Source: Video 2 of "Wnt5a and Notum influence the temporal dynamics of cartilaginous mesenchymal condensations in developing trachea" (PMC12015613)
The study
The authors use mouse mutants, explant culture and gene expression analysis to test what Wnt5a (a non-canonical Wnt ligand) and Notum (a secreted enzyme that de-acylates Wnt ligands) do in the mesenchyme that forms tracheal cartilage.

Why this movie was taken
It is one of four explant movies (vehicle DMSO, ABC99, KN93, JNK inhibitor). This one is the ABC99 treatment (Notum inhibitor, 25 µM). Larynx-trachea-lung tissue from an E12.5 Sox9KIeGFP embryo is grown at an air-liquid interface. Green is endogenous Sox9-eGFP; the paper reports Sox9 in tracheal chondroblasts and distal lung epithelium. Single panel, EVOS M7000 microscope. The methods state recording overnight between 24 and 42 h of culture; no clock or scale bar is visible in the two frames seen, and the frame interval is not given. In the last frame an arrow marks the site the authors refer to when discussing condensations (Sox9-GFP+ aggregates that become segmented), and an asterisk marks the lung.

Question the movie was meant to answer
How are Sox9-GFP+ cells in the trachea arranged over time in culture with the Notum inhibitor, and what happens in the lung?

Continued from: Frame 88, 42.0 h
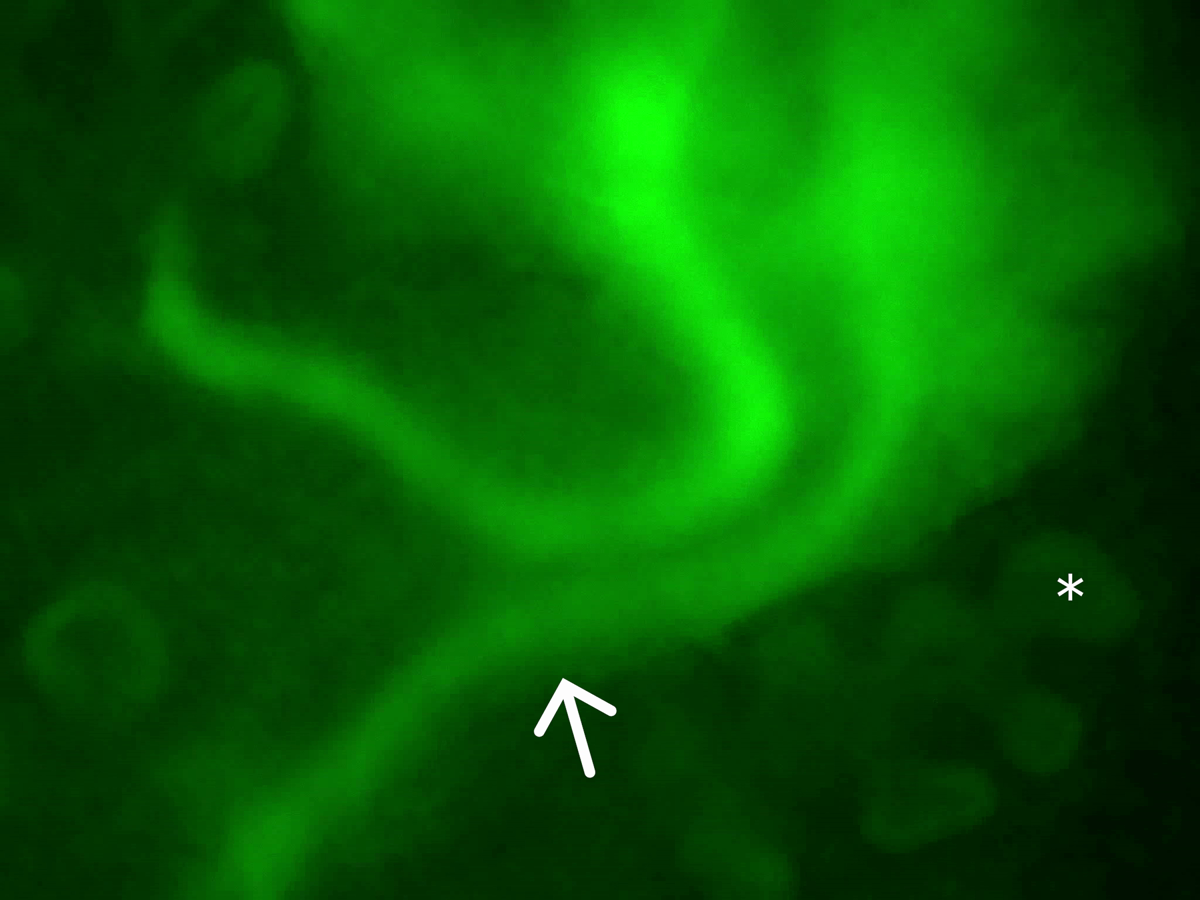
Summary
Mesenchymal chondroblasts switch on Sox9 and normally cluster into periodic condensations that prefigure the tracheal cartilages; in mouse embryos Sox9-EGFP is uniform along the trachea at E12.5 and periodic at E13.5 (PMC7642454). Notum restrains Wnt signaling by de-acylating its ligands; ABC99 should remove that restraint. From 24.0 to 34.3 h, the Sox9-eGFP+ cells kept two continuous bands from larynx to bronchi, without distinct aggregates or Sox9-poor gaps. Meanwhile the bands brightened by roughly a tenth to a fifth while lung buds near the asterisk and the background hardly changed, so reporter was probably accumulating in the chondrogenic mesenchyme. The lung stayed active: outer buds moved away from the airway, and by 34.3 h several showed Sox9+ rims around probable lumens. At 40.6 and 41.4 h the bands were brighter and still unsegmented, and the elongated bud was about a tenth longer with a shallow waist; no bud clearly split.

The movie holds the 34.3 h image until 40.6 h and returns to it from 42.0 h to the end, so those stretches add no evidence. Times are worked out from frame numbers; the stage captioned 30 h in the DMSO movie falls near 31 to 32 h on this scale, so late times may be off.

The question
In this ABC99 explant, Sox9+ tracheal cells remain continuous, unsegmented bands through 41.4 h, the last new view. The arrowed final picture agrees but repeats the 34.3 h tissue; the same site is also unbroken at 41.4 h. The companion DMSO explant shows when segmentation is due: the authors mark it at 30 h, one of its bands carries bright swellings by the stage labelled 34.3 h here, and both bands are beaded by 41.4 h. The lung's Sox9+ buds persist, shift and modestly extend, which supports the authors' statement that the drug was not toxic, although clear branching is not visible in this field.

The descriptive answer is clear at tissue scale. Whether Notum inhibition prevents condensation is only partly answered: there is one explant per treatment, the clearest DMSO beading comes after the last ABC99 view, block and delay cannot be separated, widefield blur could hide fine clusters, and Wnt activity is not reported.

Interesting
First, reporter level and pattern come apart. The ABC99 bands gain Sox9-eGFP, as the DMSO bands do, yet do not visibly sort. That suggests Notum may matter for cell rearrangement more than for chondrogenic identity. Confidence is moderate, since eGFP is stable and single cells are not resolved. Live imaging of single Sox9+ cells, with Axin2 and Col2a1 measured alongside, would test it.

Second, the bronchial stretches of the bands are not perfectly even late on: shallow bright and dim stretches deepen slightly. They may be a weak or late attempt at condensation, or uneven tissue thickness, since some are present at the start. Confidence is low. Imaging well past 42 h would show whether they become cartilage. The stretches are probably chondrogenic mesenchyme, because Sox9+ mesenchyme surrounds the bronchi at E12.5 (PMC4222279) and the matching stretches become beaded in the DMSO explant.

Third, the bands near the bifurcation shift toward the concave side of the tracheal bend by a fraction of their width, and go on doing so to 40.6 h. Buds right beside the airway ride along, the larynx moves less, and the outer buds move away. Simple stage drift would move everything together, so growth, airway muscle tension or flattening could be bending the tissue. Confidence is moderate for the shift, low for cause. Tracking landmarks with and without a muscle relaxant would test it.

